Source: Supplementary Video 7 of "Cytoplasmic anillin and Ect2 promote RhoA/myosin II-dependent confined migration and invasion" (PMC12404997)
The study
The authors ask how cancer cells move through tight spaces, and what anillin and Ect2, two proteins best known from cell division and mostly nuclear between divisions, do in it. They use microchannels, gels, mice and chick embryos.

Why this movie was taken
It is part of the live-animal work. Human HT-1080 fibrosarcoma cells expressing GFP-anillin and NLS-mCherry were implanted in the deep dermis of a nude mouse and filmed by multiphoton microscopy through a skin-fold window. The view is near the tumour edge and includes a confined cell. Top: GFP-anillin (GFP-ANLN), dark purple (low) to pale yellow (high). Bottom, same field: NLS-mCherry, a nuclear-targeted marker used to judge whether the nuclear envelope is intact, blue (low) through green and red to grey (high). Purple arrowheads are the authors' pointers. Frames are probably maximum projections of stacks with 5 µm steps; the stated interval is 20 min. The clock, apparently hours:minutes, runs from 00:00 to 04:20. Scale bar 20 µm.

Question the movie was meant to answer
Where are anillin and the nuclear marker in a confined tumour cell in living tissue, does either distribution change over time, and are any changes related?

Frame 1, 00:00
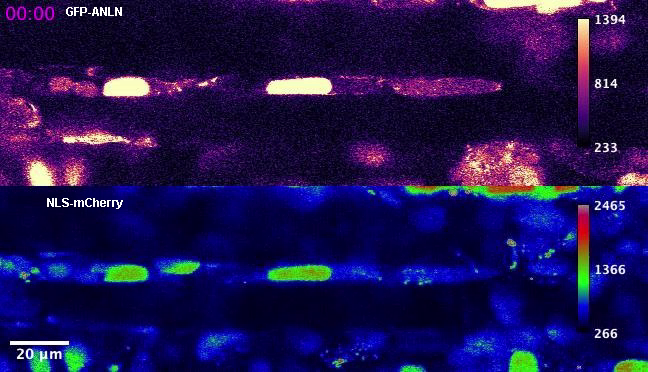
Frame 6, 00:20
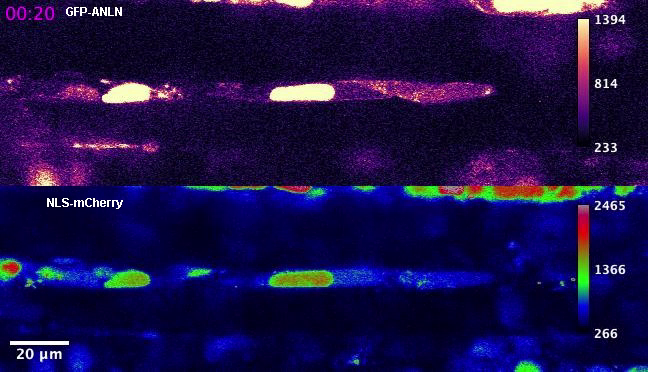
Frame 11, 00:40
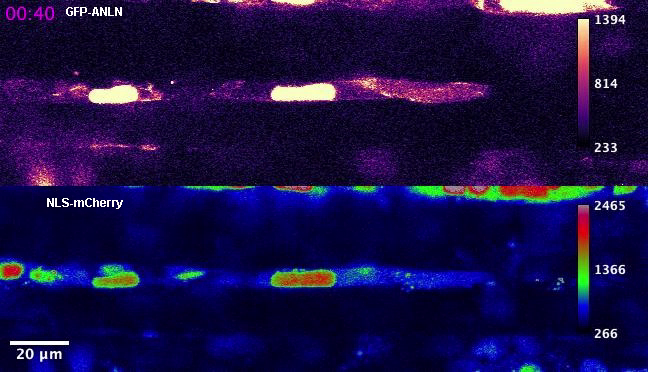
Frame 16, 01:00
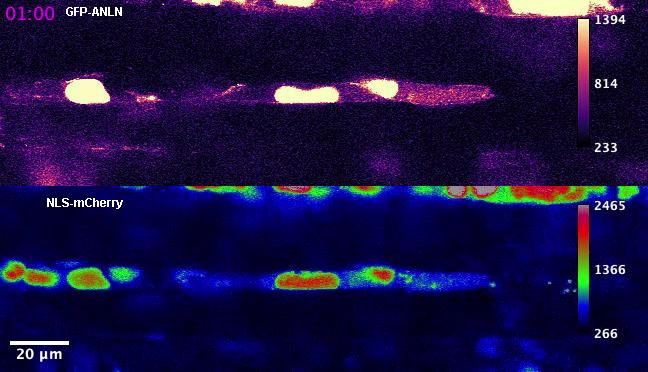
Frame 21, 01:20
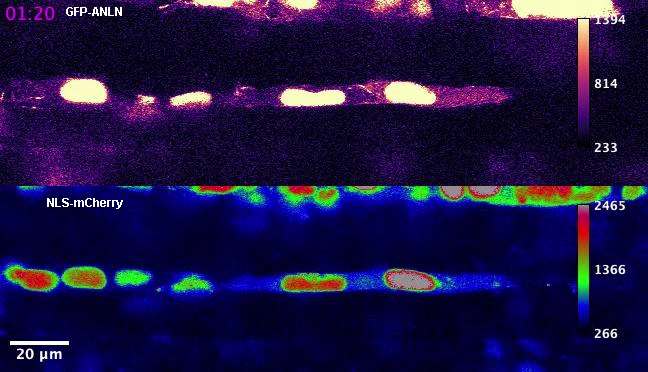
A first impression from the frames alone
Neighbouring tumour nuclei differ greatly in anillin content at similar or higher NLS-mCherry. Seen: the rearmost nucleus reaches the top of the NLS-mCherry scale by about 02:00-04:00, yet the matching place in the anillin channel stays dim. A second, moderate NLS-mCherry body that passes the slim nucleus is also anillin-poor. Next to them, the rear and follower nuclei saturate anillin. The notes do not discuss the rearmost nucleus. Known: anillin is degraded after mitosis through APC/C and builds up again later in the cycle. Inference: anillin-poor nuclei may be in G1 and anillin-rich ones in S/G2. The amount of anillin a rupture can release would then depend on cell-cycle stage, so only some confined cells could answer a leak with cortical anillin. Uneven transgene expression is the plain alternative.

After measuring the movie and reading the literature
Some tumour nuclei carry almost no tagged anillin
In living mouse tissue, neighbouring tumour nuclei with a similarly bright nuclear marker can differ about five-fold or more in tagged anillin; the difference is real, but whether cell-cycle stage or uneven expression of the tag causes it is untested.

What would decide the cause was not available: no cell-cycle marker, no expression control for this line, no unclipped data, and no anillin-poor nucleus seen to rupture. What follows is therefore a confirmed sight with an untested cause.

In the central track at 02:40, one of five mCherry-bright nuclei, the rearmost, holds hardly any tagged anillin; the other four are at or near the anillin ceiling. At all 13 time points where it could be segmented, its anillin is 426-555, close to its surroundings (389-550), while NLS-mCherry runs from about 1,600 to the top of the scale. A neighbour with less NLS-mCherry at five of six compared times is fully clipped in anillin. The gap is at least 4.7-fold throughout and at least seven-fold at eight of 13 times. Overlapping bodies at the rear mean that this may be one nucleus or two in succession, so the marker's rise and the absence of an anillin rise are not one cell's history. A second, dimmer body is at anillin background, but does not have similar NLS-mCherry and may not be an intact nucleus.

Videos 8 and 10 show the same kind of nuclei, two of three sister movies; Video 9 is too full of debris. The paper's Fig. 4a,b shows red-only nuclei beside cyan ones, without comment in the passages I found.

Two ordinary causes compete. Anillin depends on APC/C and is low in unsynchronised cells; tagged anillin is dimmer in G1 in zebrafish and serves as a cell-cycle readout in mouse heart; endogenous anillin is uneven in unmodified HT-1080. Against this, cultured HT-1080 is only 28% G1, yet red-only nuclei look common in the tumour, and a signal at background suits missing expression. Cell cycle about 45%, uneven expression about 40%.

The functional extension is weaker. In synchronised cultures, 68-73% G1, only a few per cent of 69 and 91 cells lack cortical accumulations. A strict 'empty in G1' rule predicts many more, unless only GFP-positive cells were scored.

One practical point: the counting rule I found drops cells without mCherry or a clear envelope, not cells without GFP. If it was also used in mice, which I could not establish, anillin-poor cells would lower the percentages with accumulations.

Nearest known result: anillin-eGFP differences between G1 and G2 nuclei in zebrafish. Little is left as new. A decisive test would be tagged endogenous anillin with a cycle reporter, unclipped, before and after rupture.

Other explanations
1. Uneven expression, silencing or loss of GFP-anillin: about 40%. For: signal at or near local background; two introduced constructs; many red-only nuclei in core and tracks; wild-type Video 12 patchy, mutant nearly uniform. Against: endogenous anillin is also uneven. Not testable: I found no sorting data for this line (sorting is described for other lines). The Video 12 contrast cuts both ways: a mutant without the NLS spreads through the cell, may escape degradation, and display gains may differ.
2. Earlier nuclear rupture, anillin exported and not re-imported: about 7%. Nuclear GFP falls over repeated ruptures in channels (n = 16 cells). Against: no bright cortical anillin around the rearmost nucleus until a small bright patch near the rear edge at 04:00-04:20 whose owner is unclear.
3. Phagocyte or other cell carrying mCherry: about 5% for the rearmost (compact, oval), more for the dim second body. The authors mark fluorescent phagocytes in this tumour.
4. Focus or z-plane artefact: about 3%. Frames are probably projections, and the leader appears in both channels together at 01:00-01:20 (movie sheets). No z-stack was available, so this is argued, not measured. Bleaching or saturation would not spare mCherry and darken GFP in single nuclei.

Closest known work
Nearest: PMC5249142 (opened, passages). Anillin-eGFP intensity differs between nuclei, lower in G1 and higher in G2, in live zebrafish retina. Same: bright and dim nuclei side by side. Differs: own regulatory sequence, not tumour, not confined.
PMC4414935 (opened, passages): H2B-mCherry with CAG-eGFP-anillin as a cell-cycle readout. Same: two-colour design. Differs: mouse heart cells.
PMC7296215 (opened, passages): anillin level depends on APC/C. Differs: blots, HeLa and A549.
PMC6627020 (opened, passages): HT-1080-Fucci in confinement; S/G2 cells slow more than G1. Differs: no anillin.
PMC12404997 (source, opened in part): displays the mixture, does not analyse it.
PMC6210921 (title and opening only): most tumour cells are not cycling.
Left as new: only the same mixture seen in confined tumour cells in a mouse, already visible in Fig. 4. I found no paper on anillin released at rupture by cell-cycle phase, in 7 searches of the open literature.

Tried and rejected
First segmentation counted purple arrowheads as mCherry objects; repeated with arrowheads masked, although some label and edge fragments remain. Video 9 counts rejected as debris. Numbers of low and high detections in a check repeat the same nuclei over time with arbitrary thresholds, so they are not cell fractions. Ratios for rich nuclei were impossible because anillin is clipped. A single 4 h trace of the rearmost nucleus was dropped because identity is ambiguous. 'At least seven-fold' was narrowed: 8 of 13 time points reach it. Video 12 cannot settle expression (uncalibrated display, different lines and constructs). One script failed for a missing module.

